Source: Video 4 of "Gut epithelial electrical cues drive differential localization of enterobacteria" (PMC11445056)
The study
The authors measure electrical currents and potentials in mouse caecum and rat ileum, and film bacteria in sealed, glass-bottom microfluidic chambers (channel about 0.12 mm high) with and without an applied direct-current electric field.

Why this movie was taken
It is part of the tests of the role of flagella. The cells are Salmonella enterica serotype Typhimurium carrying mutations in both flagellin genes (ΔfliC, fljB::MudJ), labelled "fliC/fljB mutants", in motility buffer. It is a single grey panel that looks like differential interference contrast, with no fluorescent marker shown; the methods give a ×40 oil objective. The label "+ ----> -" marks the field, with anode (+) left and cathode (-) right. It is absent in the first frame and present in the last; the switch time is not stated. The usual strength was 2 V/cm, not confirmed for this movie. The clock runs from 00:00 to 02:00, apparently min:s, over 121 frames, matching the stated 1 s interval. No scale bar is visible in the supplied frames.

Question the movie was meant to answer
How do bacteria with these flagellin mutations behave without and with an applied electric field?

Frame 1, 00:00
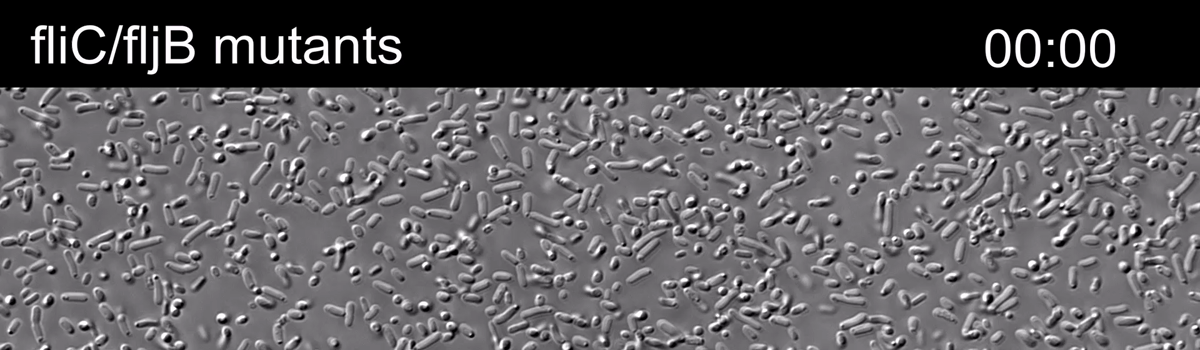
These are Salmonella Typhimurium cells unable to make either flagellin, FliC or FljB, the proteins that form the long helical filament. In wild-type cells, a proton-driven rotary motor in the envelope turns each filament through a flexible hook. Counterclockwise rotation bundles the filaments and pushes the cell forward, and clockwise switching makes it tumble. These mutants probably still build the motor and hook, but without a filament the motor has almost nothing to push against the fluid.

The coming field therefore separates active swimming from passive transport. Salmonella's surface is generally negatively charged, largely through lipopolysaccharide, so electrophoresis would pull cells toward the anode, while electro-osmotic flow along negatively charged glass usually runs toward the cathode. Directed movement that needs flagella should be lost here, leaving only these passive effects and Brownian motion.

No field is marked yet. The population is dense, and its rods point in many directions with no obvious common axis. Many lie flat in focus, probably settled near the glass, while compact round profiles are likely rods standing on end or tilted. A few have mid-cell constrictions consistent with division, and some touch in small groups. One frame cannot show whether they move, and DIC would not resolve the filaments, so their absence rests on genotype.

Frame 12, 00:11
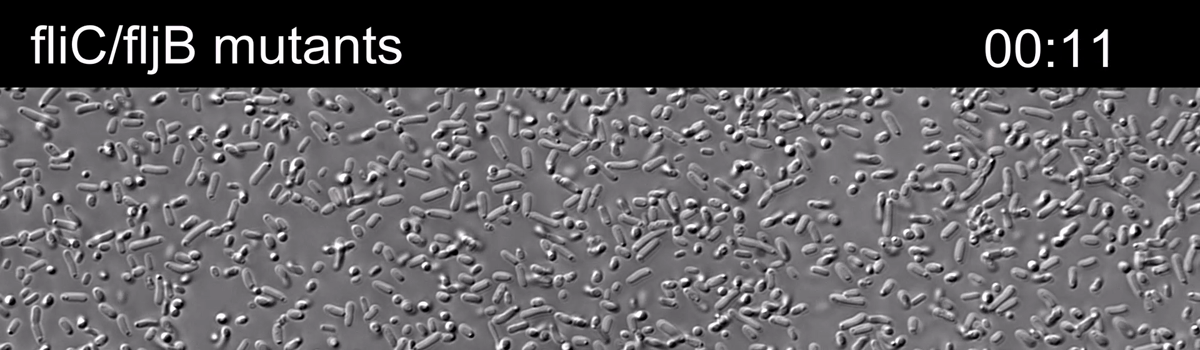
With no field marked yet, this population shows no swimming. Nearly all the cells keep their place and angle for 11 s, including the ones in clusters and those with constrictions. Wild-type Salmonella typically swims at tens of micrometres per second, so it would have crossed many body lengths in this time.

Most of these cells are also stiller than free Brownian motion would allow. A freely suspended rod this size should diffuse about a body length in 11 s and turn noticeably within seconds. They are therefore probably held to the glass, perhaps by lipopolysaccharide or fimbriae.

A minority are loose. Beside a ring-like cell, a compact round profile gives way to a rod within 2 s, then that rod changes tilt while staying nearby. It is probably one cell rocking thermally, which supports reading such profiles as rods seen end-on. Blurred cells also come and go just out of focus, with no shared direction.

These loose cells are the ones that can report passive drift in the field, since adhesion could mask it in the others.

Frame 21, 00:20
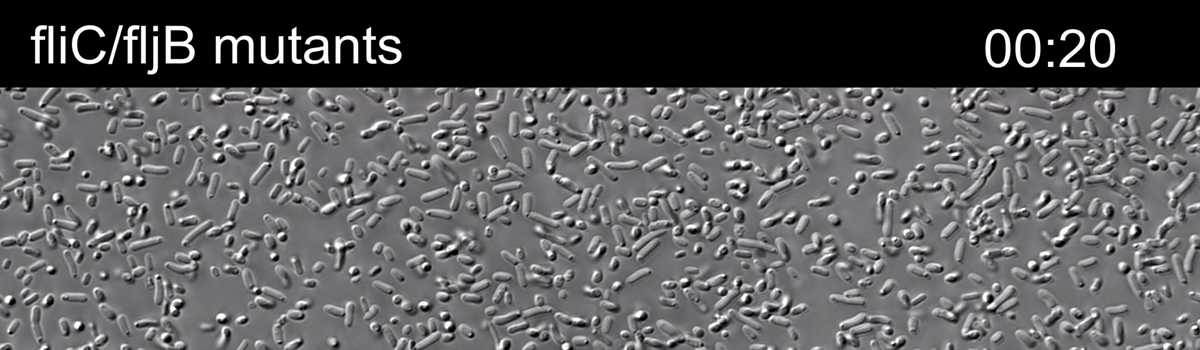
These flagellin mutants still do not swim, and with no field marked, nearly all keep their place and angle for another 9 s. The attached majority, including cells in clusters, is therefore held for at least 20 s, which supports adhesion to the glass or to neighbours.

The clearest movement is the loose rod beside the ring-like cell. It lies nearly flat and slightly out of focus at 00:11, swings and shortens by 00:14, shows a compact, bright, end-on profile at 00:15 to 00:16, tilts at 00:17 to 00:18, and is nearly end-on again at 00:19 to 00:20. Its centre also shifts by more than half a body length across the gap, so a firm hinge at one pole is unlikely; it is probably turning freely by thermal motion just above the glass, hemmed in by its neighbours. A bare hook rubbing on a surface could in principle turn it too, but the swings show no steady rotation.

Nearby, a blurred cell above the focal plane wanders back and forth without net progress, as Brownian motion predicts. There is thus no obvious background flow here to confuse with a later field response.

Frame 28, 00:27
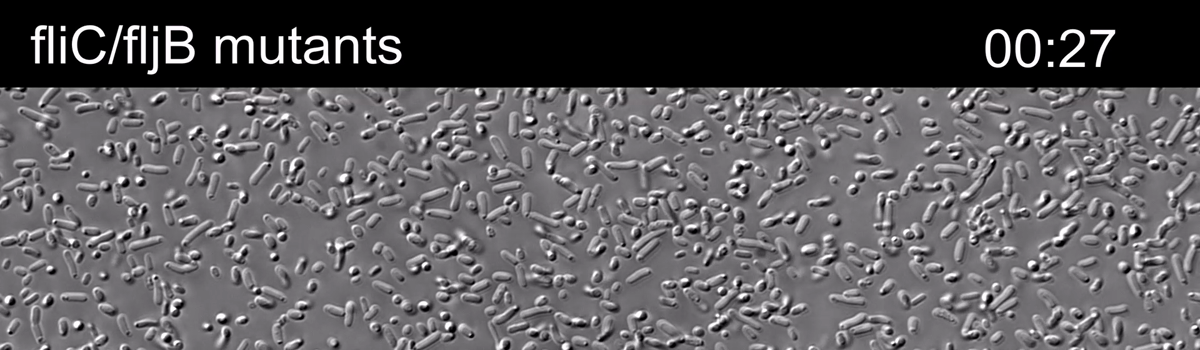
With still no field marked, the flagellin mutants remain a mostly attached, non-swimming population, and the same rods and clusters keep their positions and angles for another 7 s.

The loose cells show thermal wandering near the glass. At the end of a chain of attached rods, a small cell moves away by 00:22, blurs as it leaves focus, and a similar blurred profile is back beside the chain by 00:25 to 00:27, probably the same cell. Near the ring-like cell, the rod that was turning there at 00:20 blurs at 00:21, comes briefly back toward focus at 00:22, then fades again and appears to overlap the ring-like cell by 00:27. It is therefore rising and falling as well as turning, which fits a free cell better than one hinged to the glass. Neither cell keeps a heading, and the attached cells beneath do not shift.

This fits slight negative buoyancy: for a bacterium-sized body, weight and thermal energy typically balance at a height of a few micrometres, so unattached cells would hover just above the surface layer. One-second sampling cannot exclude brief contacts, but there is still no shared drift.

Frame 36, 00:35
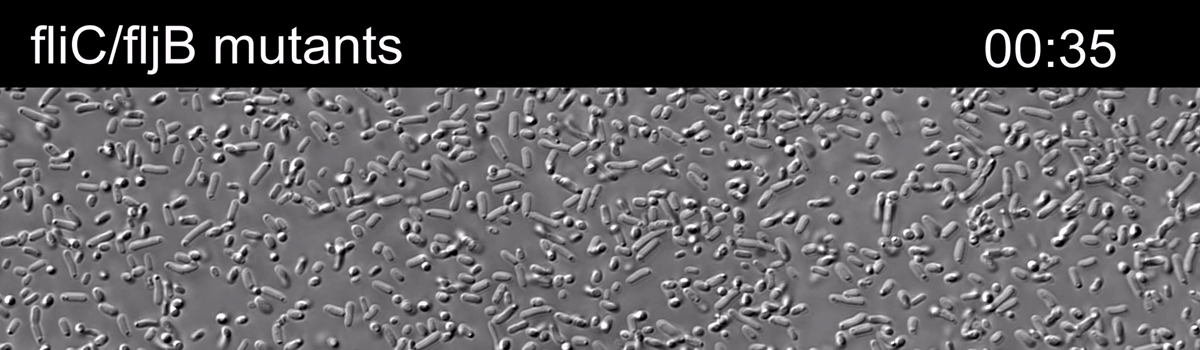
The flagellin mutants still show no swimming or shared drift. With no field marked, the attached majority has now held position and angle for 35 s, so this is a steady baseline.

The blurred cell that overlapped the ring-like cell at 00:27 slips off to one side, sits farther out at 00:30, returns close by 00:31 to 00:32, moves out again at 00:34, and is back near the ring-like cell at 00:35. The blurred cell at the chain's end behaves differently: it steps away by 00:30, returns to the end of the chain at 00:31, then backs off step by step, and by 00:35 only a faint blur is left, next to an attached rod on the far side of the gap. With no field applied, this shows that unbound cells can cross a gap by diffusion alone. The two share no heading, as expected for thermal motion rather than flow.

Excursions of about a body length over 8 s fit free diffusion near glass, but the repeated returns to the ring-like cell could also mean a weak flexible tether, perhaps fimbriae or surface polymer. A steady field force could help separate these: a free cell should drift away, whereas a tethered one should lean and stop.

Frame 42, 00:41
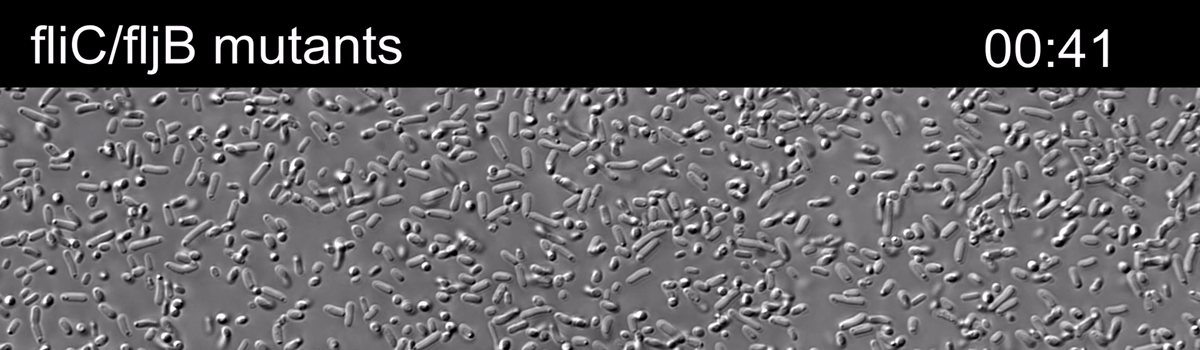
The flagellin mutants remain non-swimming, and with no field marked the attached rods and clusters have now kept their positions and angles for 41 s.

Beside an attached rod below the ring-like cell, a loose cell changes pose: it is an irregular profile overlapping the rod at 00:35 to 00:36, becomes more compact beside it by 00:37, and changes little through 00:41. It already lay compactly in this place before 00:26, so a thermal kick has probably tipped it back into a pose it had left, rocking on a contact it already has with the glass or its neighbour. Tucked against the same rod's pole, a still smaller loose cell flickers between bright and dark as it tilts. Four seconds of stillness cannot establish firm adhesion.

The blurred cell by the ring-like cell stays close until about 00:39. A faint blur lies farther off at 00:41, but whether it is the same cell is unclear, so free diffusion and a weak tether both remain possible. Another out-of-focus profile shifts over a neighbouring attached rod without moving it. These changes are local and uncoordinated, with no population-wide drift.

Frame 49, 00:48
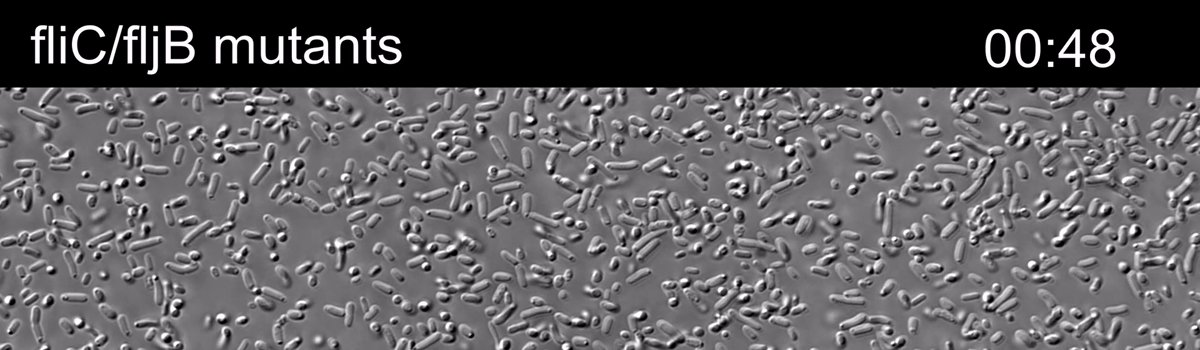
The flagellin mutants still show neither swimming nor shared drift. With no field marked, the attached rods and clusters have kept their positions and angles for 48 s.

Two loosely held cells keep rocking between the same two attached rods. The smaller is a bright, compact profile at a neighbour's pole at 00:41, shows light and dark faces from 00:42 to 00:44, and lies flatter and darker by 00:47 to 00:48. The larger one beside it, compact at 00:41, turns irregular by 00:45, compact at 00:46 and irregular again at 00:47, so its pause was not a lasting attachment. The rods beside them stay still. This is probably thermal rocking on loose contacts.

Out-of-focus cells remain uncoordinated. One faint profile hovers near the ring-like cell. Another turns and slides in a forked gap between attached rods until 00:45, then sharpens into a compact profile by 00:46 to 00:48. It has probably sunk to the glass between its neighbours, which is how a loose cell could begin to stick. Neither suggests a background flow.

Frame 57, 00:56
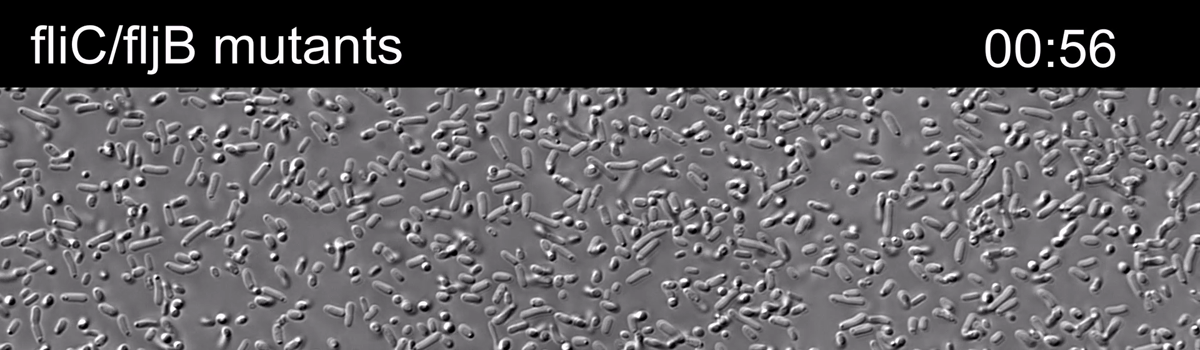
The flagellin mutants still do not swim or drift together. With no field marked, the attached rods and clusters have held position and angle for 56 s.

The loose cells keep exploring the space just above this layer. Next to a forked group of attached rods, a compact cell leaves its place by 00:49, and only a faint profile remains nearby at 00:51. A bright profile then overlies one of the rods at 00:52 to 00:53 and is hard to find by 00:55. This is probably one cell rising, passing over its neighbour and leaving focus, though one-second sampling leaves its identity uncertain. The rod beneath does not move, so any contact was too weak or brief to capture the visitor or dislodge the rod.

Nearby, a blurred profile partly surrounds a bright attached cell from about 00:52 to 00:55, then a compact, sharper profile appears between that cell and the neighbouring chain at 00:56. A loose cell has probably dropped into the gap, but one frame cannot show whether it sticks.

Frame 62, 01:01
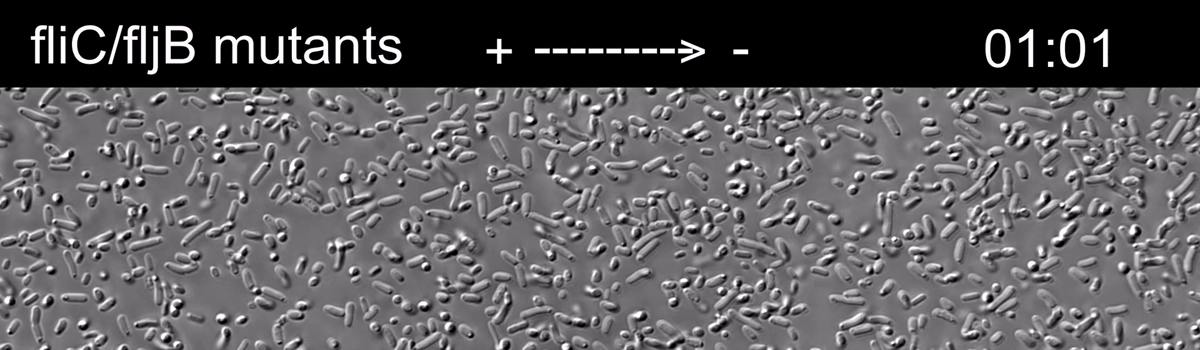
The field label first appears at 01:01 and is absent at 01:00, so these flagellin mutants have been in the marked field for about a second at most. The attached rods and clusters do not slide or realign, and that first minute makes a field-free baseline for the rest.

Loose cells should report first. Electrophoresis and electro-osmosis start almost instantly, and at the study's usual 2 V/cm a free bacterium would typically drift by a micrometre or more per second. Beside a compact cell near a long rod, a blurred companion overlaps it at 00:57, is hardly separate at 00:58 to 00:59, shows faintly on the anode side at 01:00 and stands clear there at 01:01. That direction suits a negatively charged surface, but the move began before the label, so thermal motion explains it equally well. Another blurred cell, below the long rod, scarcely shifts from 01:00 to 01:01. No shared drift is established yet.

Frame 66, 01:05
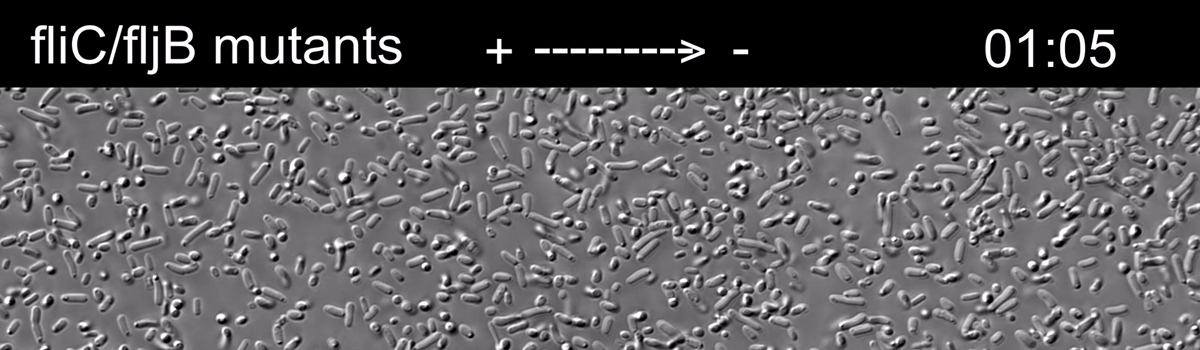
Four seconds into the marked field, these flagellin mutants show neither swimming nor a shared drift, and the attached rods keep their positions and angles. That extends the baseline behaviour into the field, though only briefly.

The loose cells still move locally. At the end of a long, thin attached rod, one loose cell is compact and steep at 01:02, lies flat as a rod at 01:03 to 01:04, then tips up again by 01:05. Its centre moves a little over half a body length toward the cathode, partly because it tips, which is still too little to tell from thermal wandering. A blurred cell above an attached neighbour hovers back and forth without net progress, and a rod that comes into focus at 01:02 between attached cells stays there.

Free cells carried at a micrometre or more per second should by now have moved at least a body length or two. These cells are therefore probably loosely tethered, or electrophoresis toward the anode and electro-osmosis toward the cathode nearly cancel; a weaker field is also possible.

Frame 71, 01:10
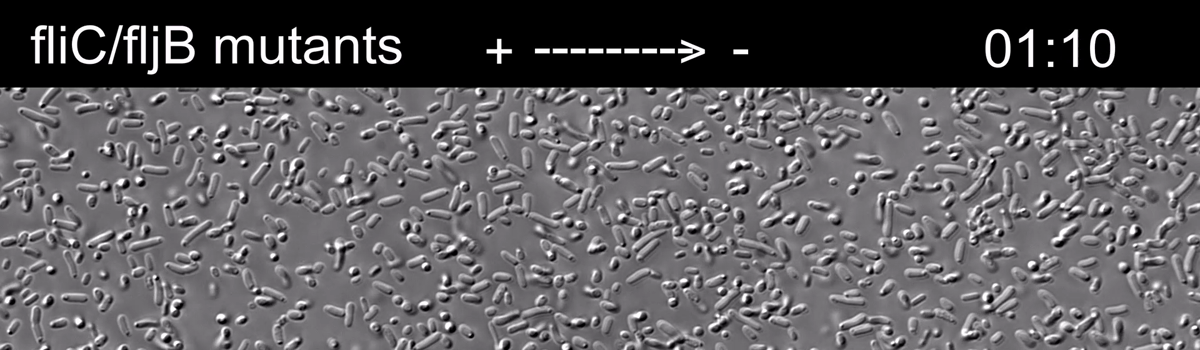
Nine seconds into the marked field, these flagellin mutants still do not swim or drift together, and the attached rods keep their positions and angles. Nothing suggests that the field frees, slides or realigns them.

The loose cell at the end of the long, thin rod remains in place while changing pose: it is compact and steep until 01:07, flat by 01:08 to 01:09, then a blurred oval at 01:10. Its centre barely shifts toward either electrode, so a tether or pivot now looks more likely than free suspension, though balanced electrophoresis and electro-osmosis could also hold it.

Another loose cell comes into focus near the pole of an attached rod by 01:07, then steps less than a body length toward the anode by 01:09 and rests against that pole at 01:10. Electrophoresis of a negatively charged cell would push it that way, but one step after several seconds of hovering fits a thermal kick equally well.

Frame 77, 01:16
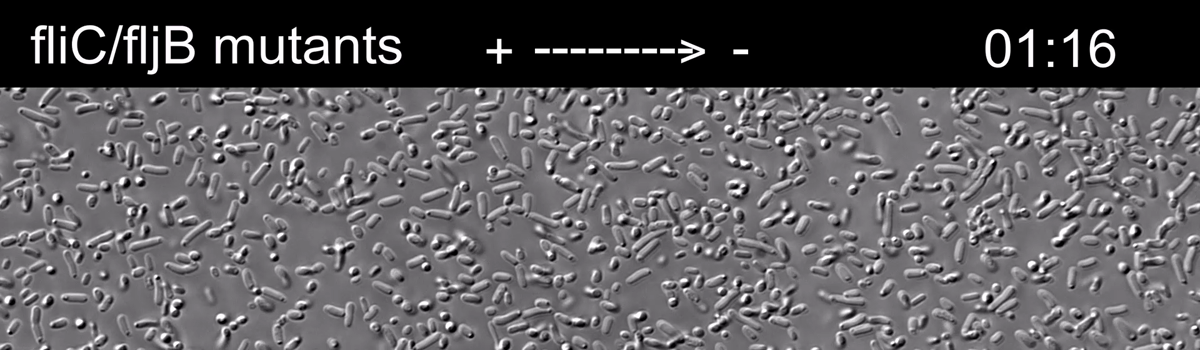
Fifteen seconds into the marked field, these flagellin mutants still neither swim nor drift together, and the attached rods keep their positions and angles.

The loose cell beyond the long, thin rod keeps turning: it stands across the field by 01:11, leans onto the rod's end at 01:12, then separates and changes angle through 01:16. Its centre edges toward the cathode until 01:15 and then comes partly back. That gap weakens my earlier idea of a fixed pivot; a flexible tether, or free wandering with electrophoresis and electro-osmosis nearly balanced, fits better.

The cell that reached an attached rod's pole by 01:10 remains there but is not firmly stuck, since it turns end-on at 01:13 and then tilts flatter. Another blurred cell crosses the thin rod mainly at right angles to the field.

Thermal motion can explain these different movements. Field-directed transport, if present, is too weak to stand out here.

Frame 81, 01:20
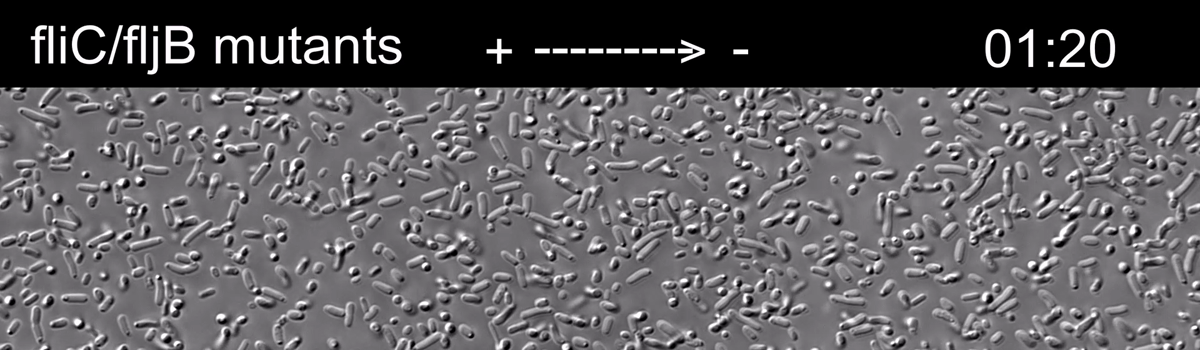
Nineteen seconds into the marked field, these flagellin mutants still show no swimming, shared drift or common alignment, and the attached rods keep their positions and angles.

The loose cell beyond the long, thin rod again changes pose without going anywhere. It lies across the field at 01:16, tips up to a compact, steep profile from 01:17 to 01:19, then lies nearly along the field at 01:20. Its centre shifts about a quarter of a body length toward the anode, then back toward the cathode, with almost no net displacement along the field. A steady pull on a flexible tether should hold it to one side, so this reversal suggests that thermal motion outweighs any net field-driven force. The final angle alone does not show alignment.

Elsewhere, the cell at the attached rod's pole is still tilted there at 01:17, is only a faint blur beside the next rod at 01:18, and cannot be found by 01:19. It has probably lifted off and left focus, moving mainly at right angles to the field, so its stay at that pole was not firm attachment. The blurred cell by the thin rod also fades by 01:19, probably leaving focus.

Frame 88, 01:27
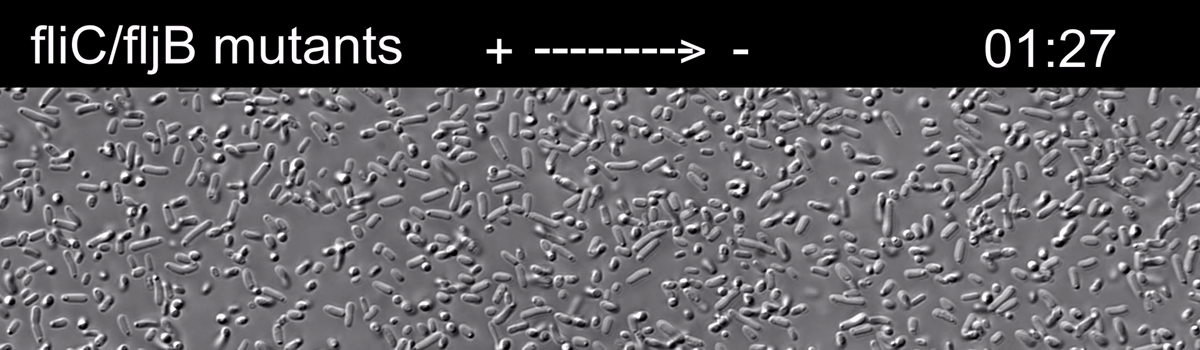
Twenty-six seconds into the marked field, these flagellin mutants still show no swimming, shared drift or common alignment, and the attached rods hold their positions and angles.

The loose cell beyond the long, thin rod lies along the field at 01:21, looks shorter at 01:22, is nearly end-on at 01:23, then is flat again by 01:24. Its centre hardly moves until 01:25. By 01:26 to 01:27 it blurs and shifts toward the attached cells beside it, mainly at right angles to the field with a slight anode-ward component. It is probably tilting or rising out of focus, as a thermal kick would make it do; the field has no obvious reason to drive that sideways step.

In the neighbouring cluster, a compact profile next to an attached oval cell becomes a rod lying across the field by 01:24 and keeps that pose through 01:27. The same cell took this crosswise pose several times before the field, for example at 00:09 to 00:10, 00:22 and 00:25, so it is probably still rocking on one loose contact. Its crosswise angle argues against a strong aligning torque, although contact with neighbours could mask a weak one.

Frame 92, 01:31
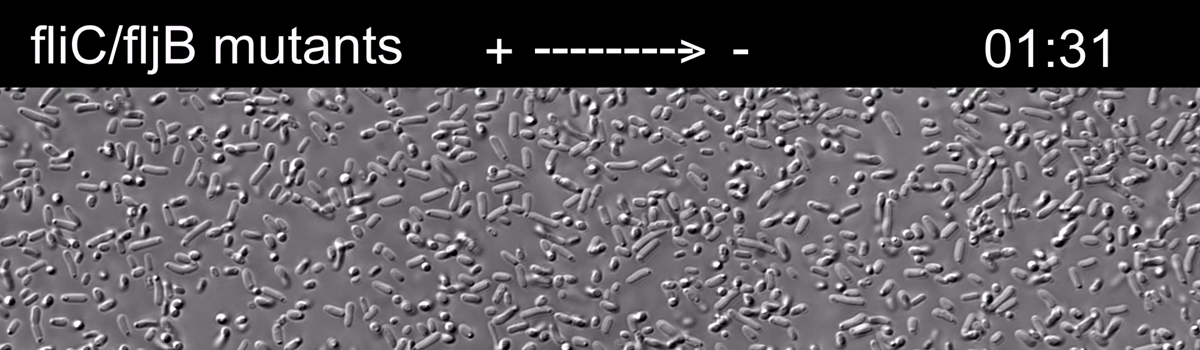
Thirty seconds into the marked field, these flagellin mutants still do not swim or drift together, and the attached rods keep their positions and angles. Thermal rocking still dominates the loose cells.

The largest move is by the loose cell that had been turning beyond the long, thin rod. Having wandered up to the crowded cluster toward the cathode, it lies roughly along the field by 01:29, swings steeply across it at 01:30, and partly overlaps an oval cell at 01:31. Its centre ends about half a body length toward the anode, as electrophoresis would predict. But it had moved about as far toward the cathode earlier in the same field, it also turns through a large angle, and another blurred cell drifts mainly at right angles to the field, so thermal motion is the simpler reading.

The cell that lay crosswise at 01:27 looks shorter and angled by 01:29 to 01:30, then lies crosswise again at 01:31, still rocking. Another oval cell tips nearly end-on by 01:29 and flattens again in place by 01:31, probably held loosely near one pole.

